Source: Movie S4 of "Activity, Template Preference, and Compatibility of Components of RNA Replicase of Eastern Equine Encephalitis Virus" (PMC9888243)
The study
The authors build plasmid systems in which alphavirus replicase proteins and a reporter-carrying template RNA are supplied separately, and test which replicases can use which templates. They also test whether cells carrying such a template could serve as sensors of virus infection.

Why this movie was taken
It is one of the sensor tests. Human HEK293T cells were transfected with HSPolI-FZsG-CHIKV, a plasmid making a chikungunya virus (CHIKV) template RNA with the green fluorescent protein ZsGreen under the viral subgenomic promoter, and about a day later infected with unmodified CHIKV at MOI 10. ZsGreen (green) is meant to report viral RNA synthesis from the template. Left panel: green fluorescence; right panel: transmitted light, used to assess cell condition (cytopathic effect), apparently the same field. Images every 30 min for 24 h (EVOS M7000); printed clock 0 to 24 h, presumably counted from infection. Scale bars 200 µm.

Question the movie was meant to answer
Does ZsGreen signal change in these cells after CHIKV infection, and if so when and in how many cells, and does the appearance of the cell layer change?

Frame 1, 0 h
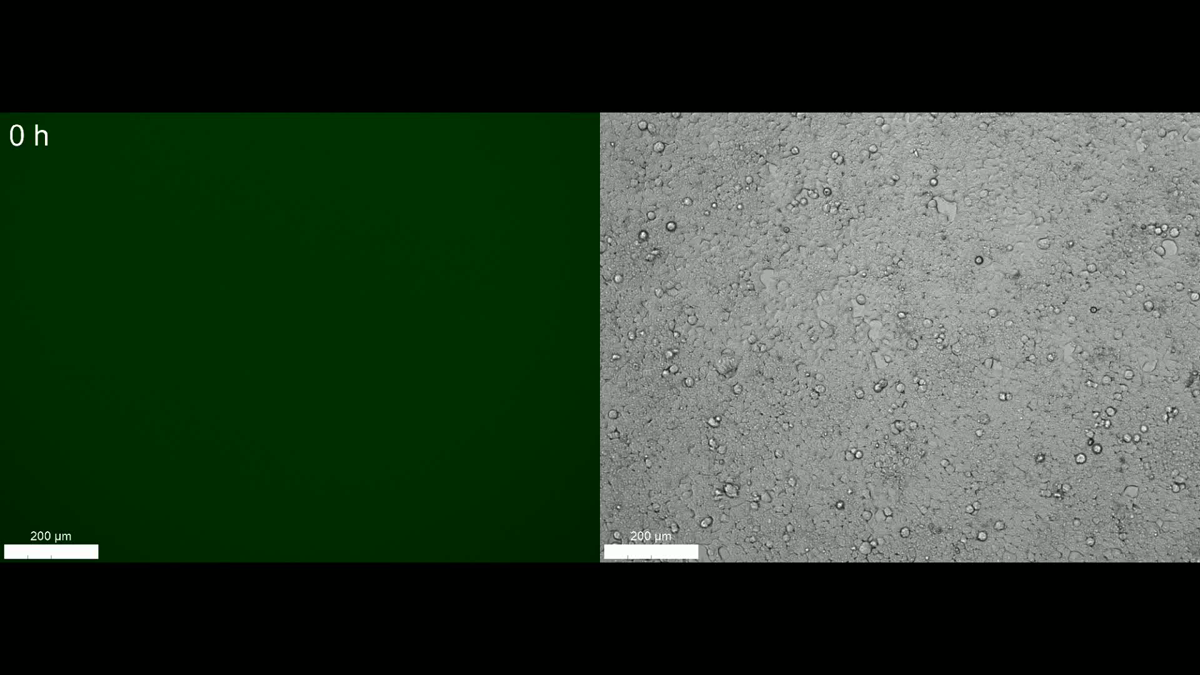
These HEK293T cells carry a sensor that should stay silent until a virus supplies the missing enzyme. The cells' own RNA polymerase I transcribes the plasmid into a CHIKV-like template RNA, but ZsGreen sits behind the subgenomic promoter, which works only when a viral replicase copies the template into a minus strand and then transcribes a short mRNA from it. In a normal alphavirus infection, the incoming genome is translated into nsP1 to nsP4, which assemble into membrane-bound replication complexes. Here the experiment asks whether replicase made from the infecting CHIKV genome will also act in trans on the template. A cell should light up only if it is both transfected and infected, and has had time to make and mature ZsGreen.

At 0 h the sensor is off: no cell stands out above the even background, so leaky ZsGreen expression is below detection at this exposure. The cells form a nearly confluent sheet with a few small gaps. Scattered round, refractile cells are probably a mix of dividing cells and loosely attached or dying ones, common after transfection. With infection just begun, they are unlikely to be viral damage, and they set the baseline for judging later cytopathic effect.

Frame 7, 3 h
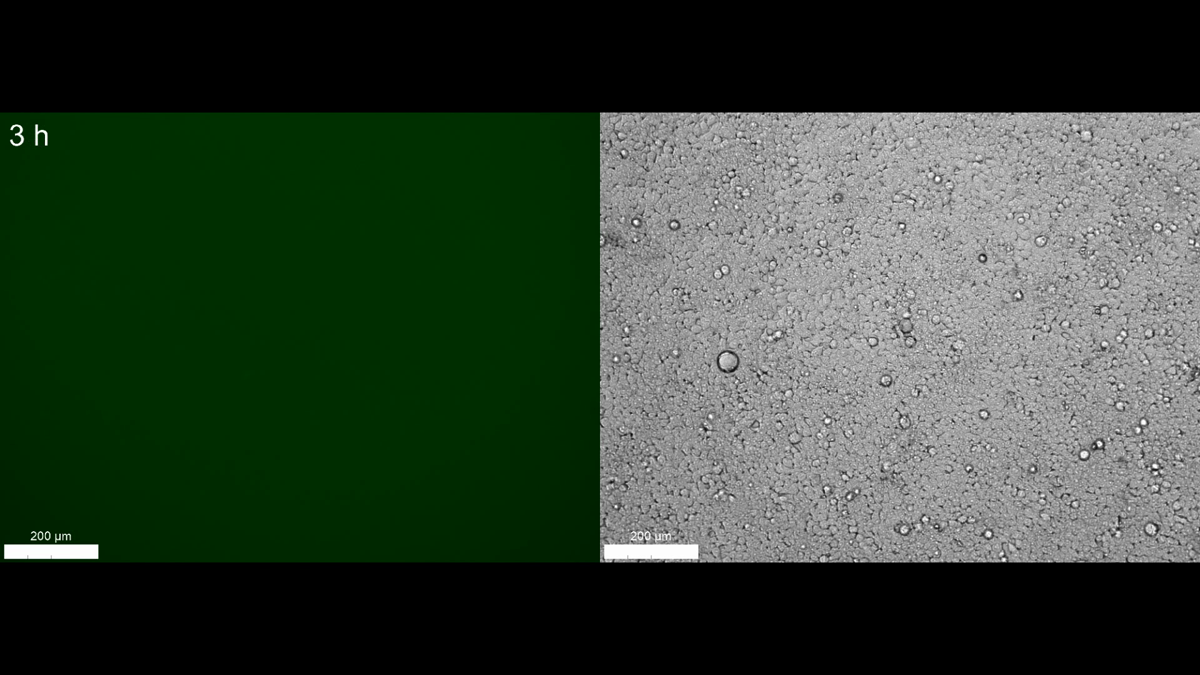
The sensor is still silent 3 h into infection: no cell rises above the ZsGreen background. That fits the delay expected between virus entry and visible reporter. In other alphavirus infections, replicase is made within the first hours, but early nsP123–nsP4 complexes mainly make minus strands, and strong plus-strand and subgenomic RNA synthesis follows after polyprotein cleavage. ZsGreen must then be translated and mature, so darkness does not rule out replication already under way.

The cell sheet shows no cytopathic effect and looks more complete. Within about 1.5 h neighbouring cells largely fill the small gaps, probably by re-spreading after medium was changed for infection. Cell borders look sharper, though focus settling may contribute. Some cells still appear to divide: one round cell becomes a touching pair by 3 h. One unusually large cell, about 45 µm across, draws in its irregular outline and becomes a smooth sphere by 2 h; it may be a polyploid cell entering mitosis, or a swelling, dying one.

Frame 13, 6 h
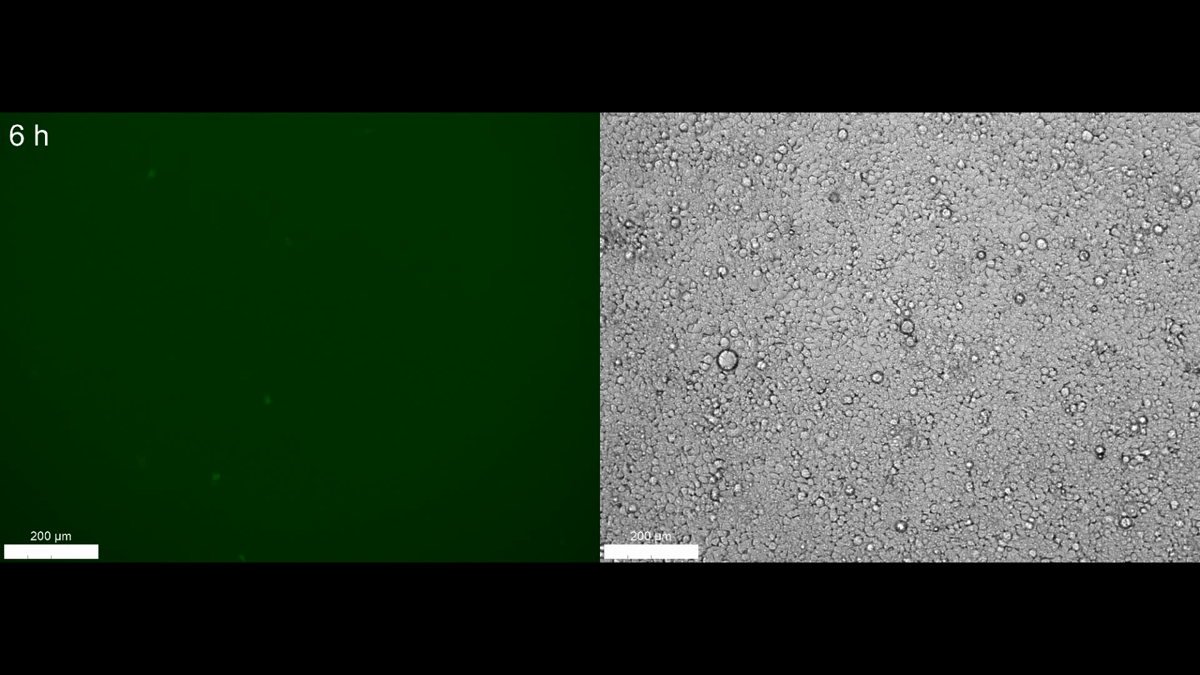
The first sensor cells are switching on. ZsGreen is barely detectable in two or three scattered cells at 5.5 h, and by 6 h about four or five rise faintly above background. This timing suggests that CHIKV replicase has copied the plasmid-derived template in trans and begun transcribing its subgenomic promoter, although this movie alone has no uninfected comparison to exclude slow leaky expression. At MOI 10 most cells should have received virus, so the few positives are probably early starters, with more template or faster replicase build-up, while others remain below detection.

The sheet stays confluent with no gaps opening, so reporter activity precedes obvious cytopathic effect. More cells look rounded by 6 h, but division and crowding could explain this as well as early infection stress. The giant cell has now stayed spherical for about 4 h without dividing, making normal mitosis less likely than mitotic arrest or a swollen, dying cell.

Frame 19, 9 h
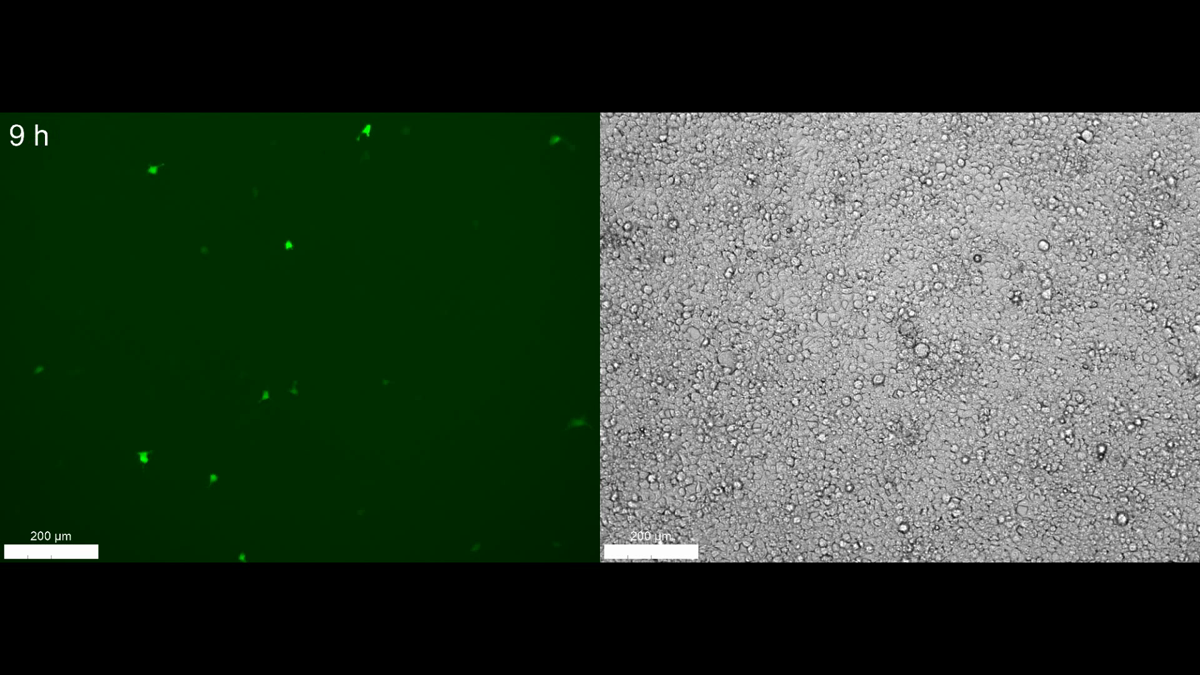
The sensor is now clearly working in a small minority of cells: about a dozen are plainly ZsGreen-positive by 9 h, with about ten more just emerging. The cells differ in rate as well as onset. Two cells barely detectable or invisible at 6 h are among the brightest by 7.5-8 h, while one faint at 6 h climbs mainly after 8 h and some early starters brighten only modestly. This probably reflects uneven template dose and replicase build-up. Positives remain well under 1% of the sheet despite MOI 10, so infection alone is unlikely to be limiting. Transfection, template level, or competition from the virus's own genome for replicase probably is.

The monolayer is still nearly continuous, but a few smooth, cell-sized clearings appear from about 7-7.5 h, and one near the centre widens through 9 h as its neighbours draw back. This could be the first loss of contact, though it is too local to call cytopathic effect. The giant cell loses its sharp refractile rim between 7.5 and 8 h and fades to a pale ghost without dividing, favouring swelling and membrane rupture over mitotic arrest. It shows no ZsGreen, so nothing links its probable death to sensor activation.

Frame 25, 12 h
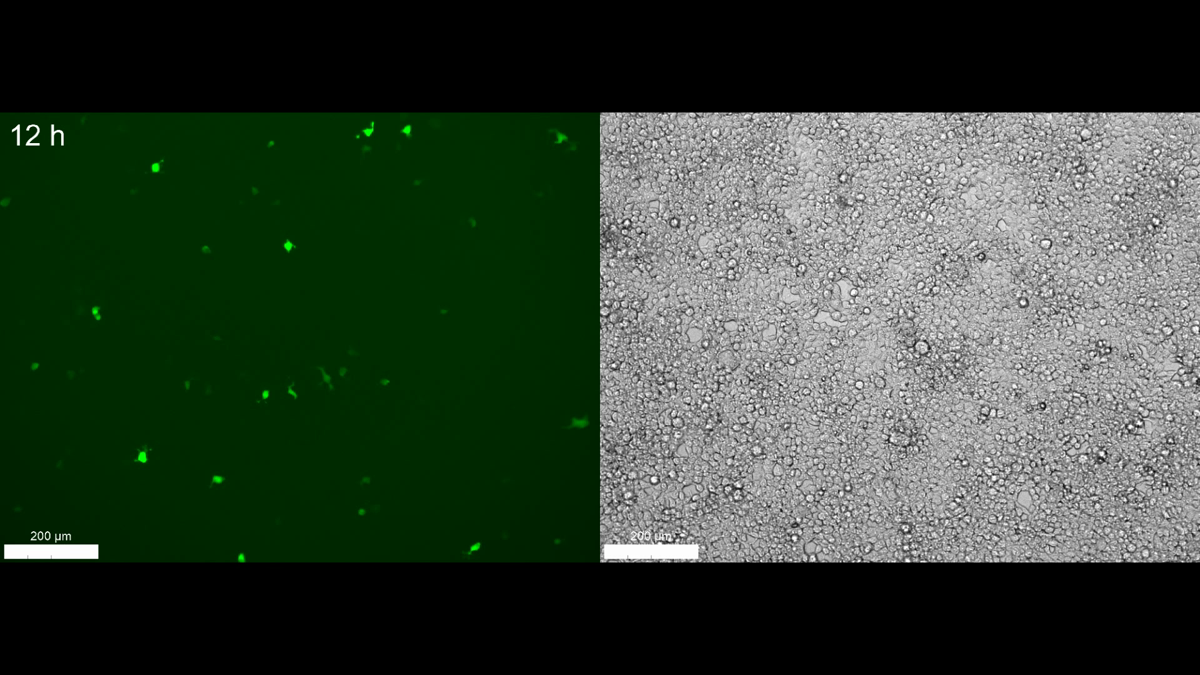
The sensor is still recruiting cells while the sheet begins to lose integrity. About 40 cells now show ZsGreen, some 20 of them brightly, roughly double the numbers at 9 h but probably still under 1% of the sheet. Late starters can be fast: one cell undetected at 10 h is faint at 11 h and among the brightest by 12 h. Late onset therefore need not mean weak replication; such cells may cross a replicase threshold later, or receive virus from a second round of infection.

The small clearings seen by 9 h widen, and neighbouring cells pull apart at new sites from about 10 h, so about a dozen distinct gaps are open by 12 h as more cells round up. This is the first plausible cytopathic effect, although contraction of a crowded sheet could contribute. The gaps are bordered by cells without bright ZsGreen, so damage does not depend on sensor activity. In other work, CHIKV nsP2 shuts off host transcription, which probably weakens cells whether or not they carry template.

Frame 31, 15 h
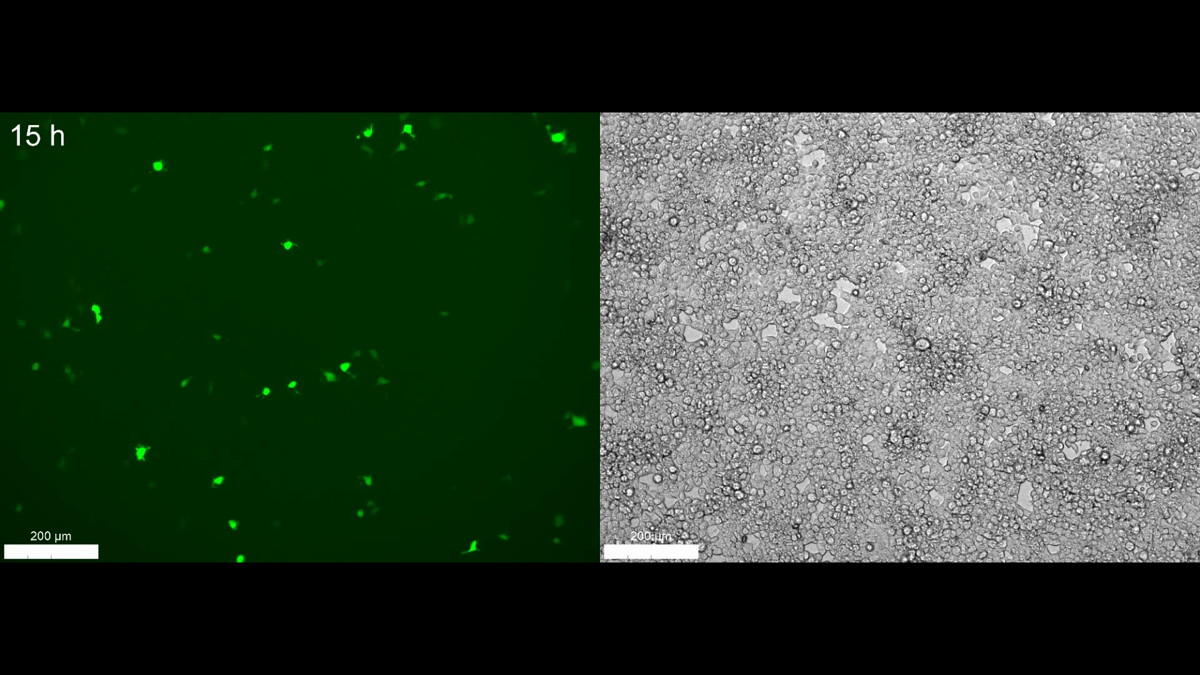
The sensor keeps recruiting cells while the sheet around them retracts. About 60 cells now show ZsGreen, nearly 40 of them brightly, and late starters still climb fast: one undetected at 12 h is faint by 13 h and bright by 14-15 h, so template copying and translation evidently continue in some cells. Every strongly positive cell from 12 h remains bright, suggesting that membranes still hold the protein in, although the brightest cells saturate the display, so a partial loss would not show.

Several positive cells also change shape. One drawn-out cell pulls into a compact body, leaving a thin process behind it, and another spread cell condenses as it brightens through 15 h. Rounding concentrates ZsGreen, so part of this brightening may not be new synthesis.

Existing gaps widen and new ones keep opening at a steady pace, so distinct gaps roughly double in number between 12 and 15 h. This spread across the sheet strengthens the case for cytopathic effect, with cells probably losing adhesion and tension pulling the edges back. Most gaps still lack bright ZsGreen cells at their borders, consistent with infection extending well beyond the cells that report it.

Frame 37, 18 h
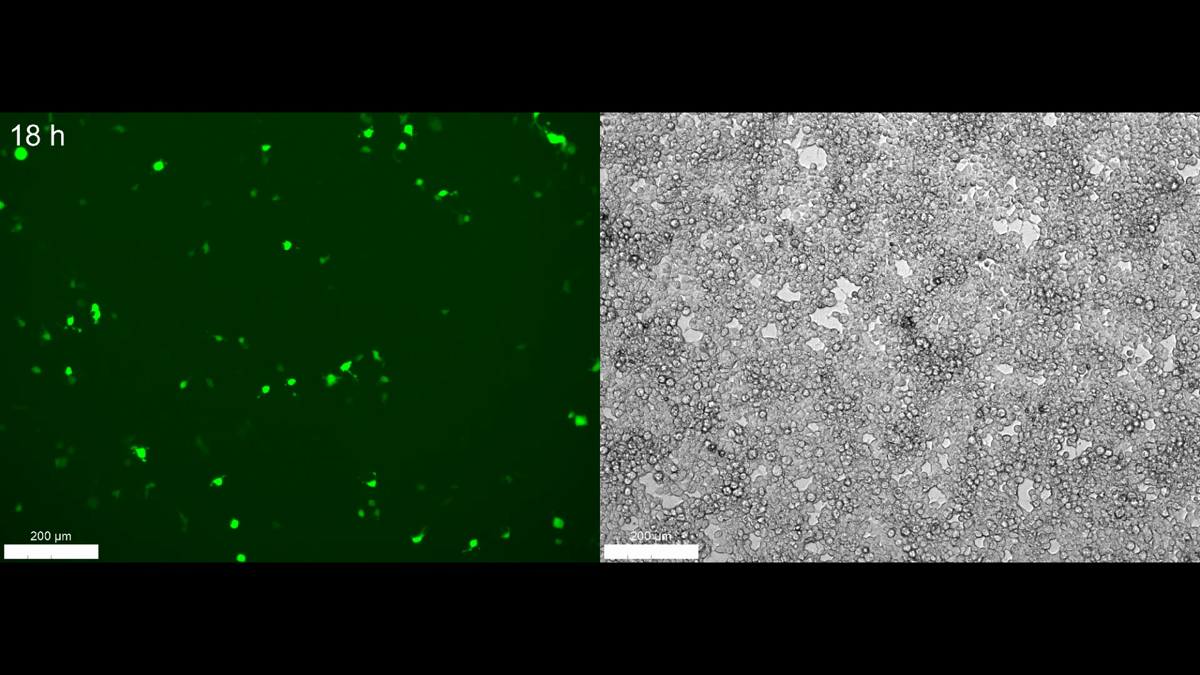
The sensor is still switching on new cells in a deteriorating sheet, with about 95 ZsGreen-positive cells by 18 h, some two-thirds of them bright and the total near 2% of the sheet. One large round cell, about 28 µm across, is barely detectable at 14.5-15 h, faint at 15.5 h and among the brightest by 17 h. It keeps its size as it brightens, so rounding cannot explain the rise. Subgenomic transcription and translation are evidently still vigorous there, probably because replicase output feeds on itself once a threshold is crossed. Another cell undetected at 16 h is bright by 17.5 h, while nearly all strong earlier positives stay bright, so few have detached or leaked heavily.

Damage spreads both as small clefts between neighbouring cells and as growth of older gaps: near the centre, the cells bridging two gaps retract and the openings merge into one. Some cells pull together into a dense, dark clump by 17 h. A large refractile cell beside it disappears between 16 and 16.5 h, leaving small refractile pieces, probably by rupture. Neither shows ZsGreen, again fitting cytopathic effect in cells that do not report infection.

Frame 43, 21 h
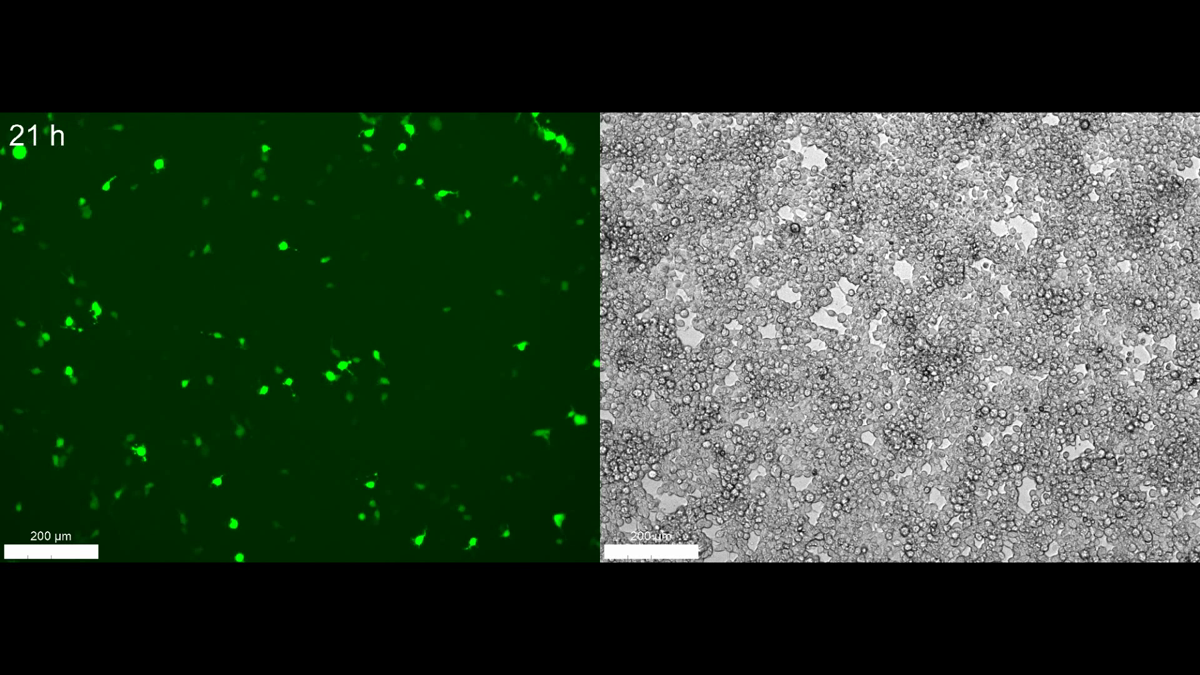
The sensor is still recruiting cells at 21 h, with roughly 115 to 120 now ZsGreen-positive, still only a small fraction of the sheet. One cell undetected at 18 h is faint at 18.5 h and fully bright by 19.5 h, and another that is only faint at 18 h is bright by 20 h, so template transcription and translation still accelerate within one or two hours in some survivors. Other newcomers stay dim, probably because they started later or have less template or translation capacity left. Most strong early positives persist, but a few shrink or dim, perhaps through rounding, blebbing or early leakage.

The largest gaps have nearly stopped growing, while cells keep separating along small clefts and one gap beside the dark clump widens. The clump itself loosens into round cells and fades, so it was probably poorly attached cells gathered on the sheet rather than a lasting contraction. Elsewhere, a dark-rimmed pair appears at 19 h and compacts into a sphere by 21 h without ZsGreen, probably dying or detached cells.

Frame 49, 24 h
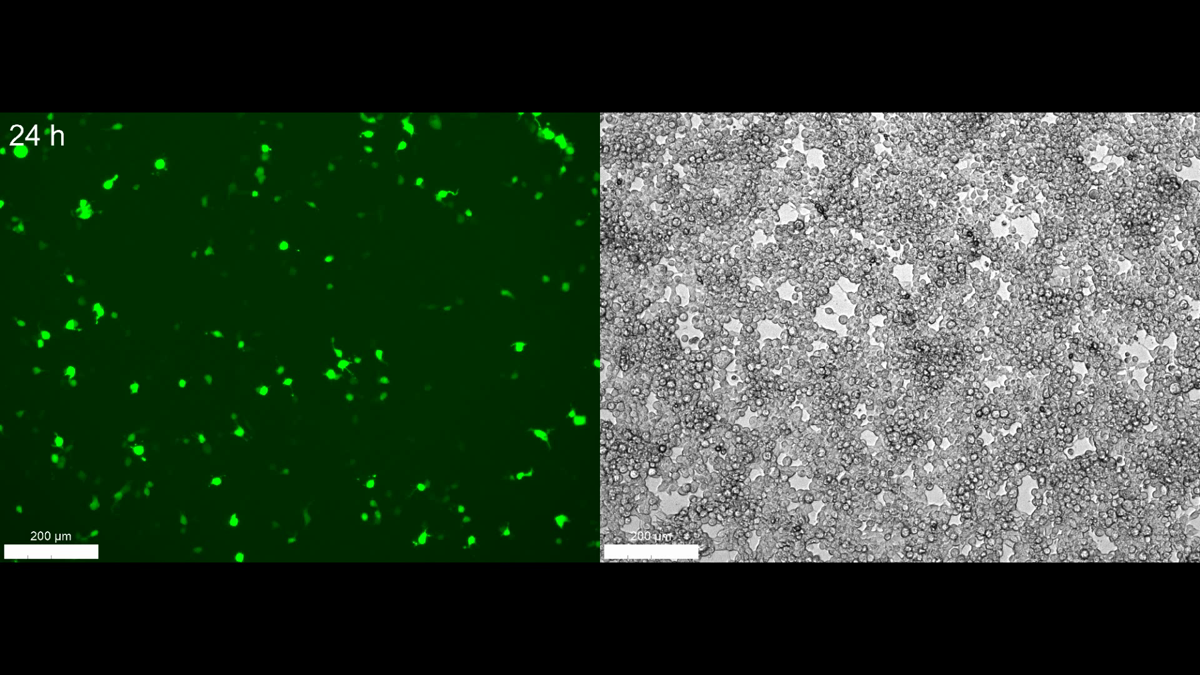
The sensor has not plateaued by 24 h: roughly 150 cells are now ZsGreen-positive, about 120 of them bright, probably around 3% of the sheet. One round cell undetected at 21 h becomes faintly visible by 22-22.5 h and is bright by 23.5 h, while a dim group brightens strongly by about 22.5 h. Some cells can therefore still transcribe and translate reporter a day into infection. Most older positives stay bright, so few have lysed or leaked heavily.

Around them, cells keep losing contact. A network of clefts opens within an hour, between 21.5 and 22.5 h, beside an older gap, and small dark bodies gather there and nearby from 22 h, probably shrunken dying cells or debris. The largest gaps barely change, and one is partly occupied by loose, rounded cells. Damage is patchy rather than total.

Overall, ZsGreen appears from about 5.5-6 h, before the first clearings at about 7-7.5 h and clear retraction from about 10 h. That order fits trans-replication of the template by CHIKV replicase. In the study's companion movie, cells carrying the same template but infected with Sindbis virus stay almost dark for 24 h, so infection stress and slow leakage alone do not light the sensor.

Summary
The HEK293T cells carry a CHIKV-like template RNA made by their own RNA polymerase I. Its ZsGreen gene should stay silent until CHIKV infection supplies replicase, which copies the template and transcribes from the subgenomic promoter. The movie shows no detectable ZsGreen cells through 3 h, the first faint cells at 5.5-6 h, about a dozen plain positives by 9 h, then about 40 visible positives by 12 h, 60 by 15 h, 95 by 18 h and 150 by 24 h. Cells start at different times and brighten at different rates, probably because template dose and replicase build-up vary. New cells still switch on near the end, so some remain able to make reporter a day into infection.

The sheet fills its small initial gaps and is continuous at 6 h. A few cell-sized clearings open from about 7-7.5 h, and from about 10 h cells round up and pull apart, with gaps spreading steadily through 24 h. By then the damage is widespread but patchy, consistent with CHIKV cytopathic effect, and most older positives remain bright.

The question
Yes, ZsGreen rises after infection. The signal is absent at 0 h, faint in about four or five cells at 6 h, plain at 12 h and present in about 150 cells at 24 h, probably around 3% of the sheet. The layer changes too: it is confluent at 6 h, has about a dozen gaps at 12 h and is broadly retracted with many rounded cells at 18-24 h. The companion movies help with why. Cells with the same template infected with Sindbis virus stay almost dark for 24 h although their sheet also opens late, so leak or infection stress alone does not explain ZsGreen. In other work, SINV replicase made no detectable subgenomic RNA from a CHIKV template [PMC7498090]. Cells given template and replicase plasmids without virus light up but keep an intact sheet, so crowding and replicase activity are unlikely to explain the gaps. These are separate wells; an uninfected template-only control is not shown here, and the fractions of transfected and infected cells are unknown.

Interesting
Late starters can brighten within one or two hours, even after 18 h. Replicase may cross a self-amplifying threshold, or second-round virus may arrive late. The fast rise is clear; its cause is uncertain. Blocking virus spread after entry, while imaging a replicase-tagged CHIKV, would separate these.

Most gaps open among cells without bright ZsGreen, while most bright cells persist. Infection probably extends well beyond reporting cells, but reporters are so scarce that randomly placed gaps would look much the same. Confidence is moderate. Staining for dsRNA or nsP3, with a transfection marker and a death dye, would show who is infected and who dies.

Some bright cells carry thin processes at 12-24 h, often left behind as their bodies become compact, and unlabelled cells also leave thin strands across the largest gap. These could be retraction fibres or virus-induced extensions, which alphavirus structural proteins can induce in other work [PMC5158078]. Similar processes appear in the companion movie with replicase but no virus, so they need not depend on structural proteins. Confidence is low. Actin and tubulin imaging at higher magnification, with and without virus, would test this.

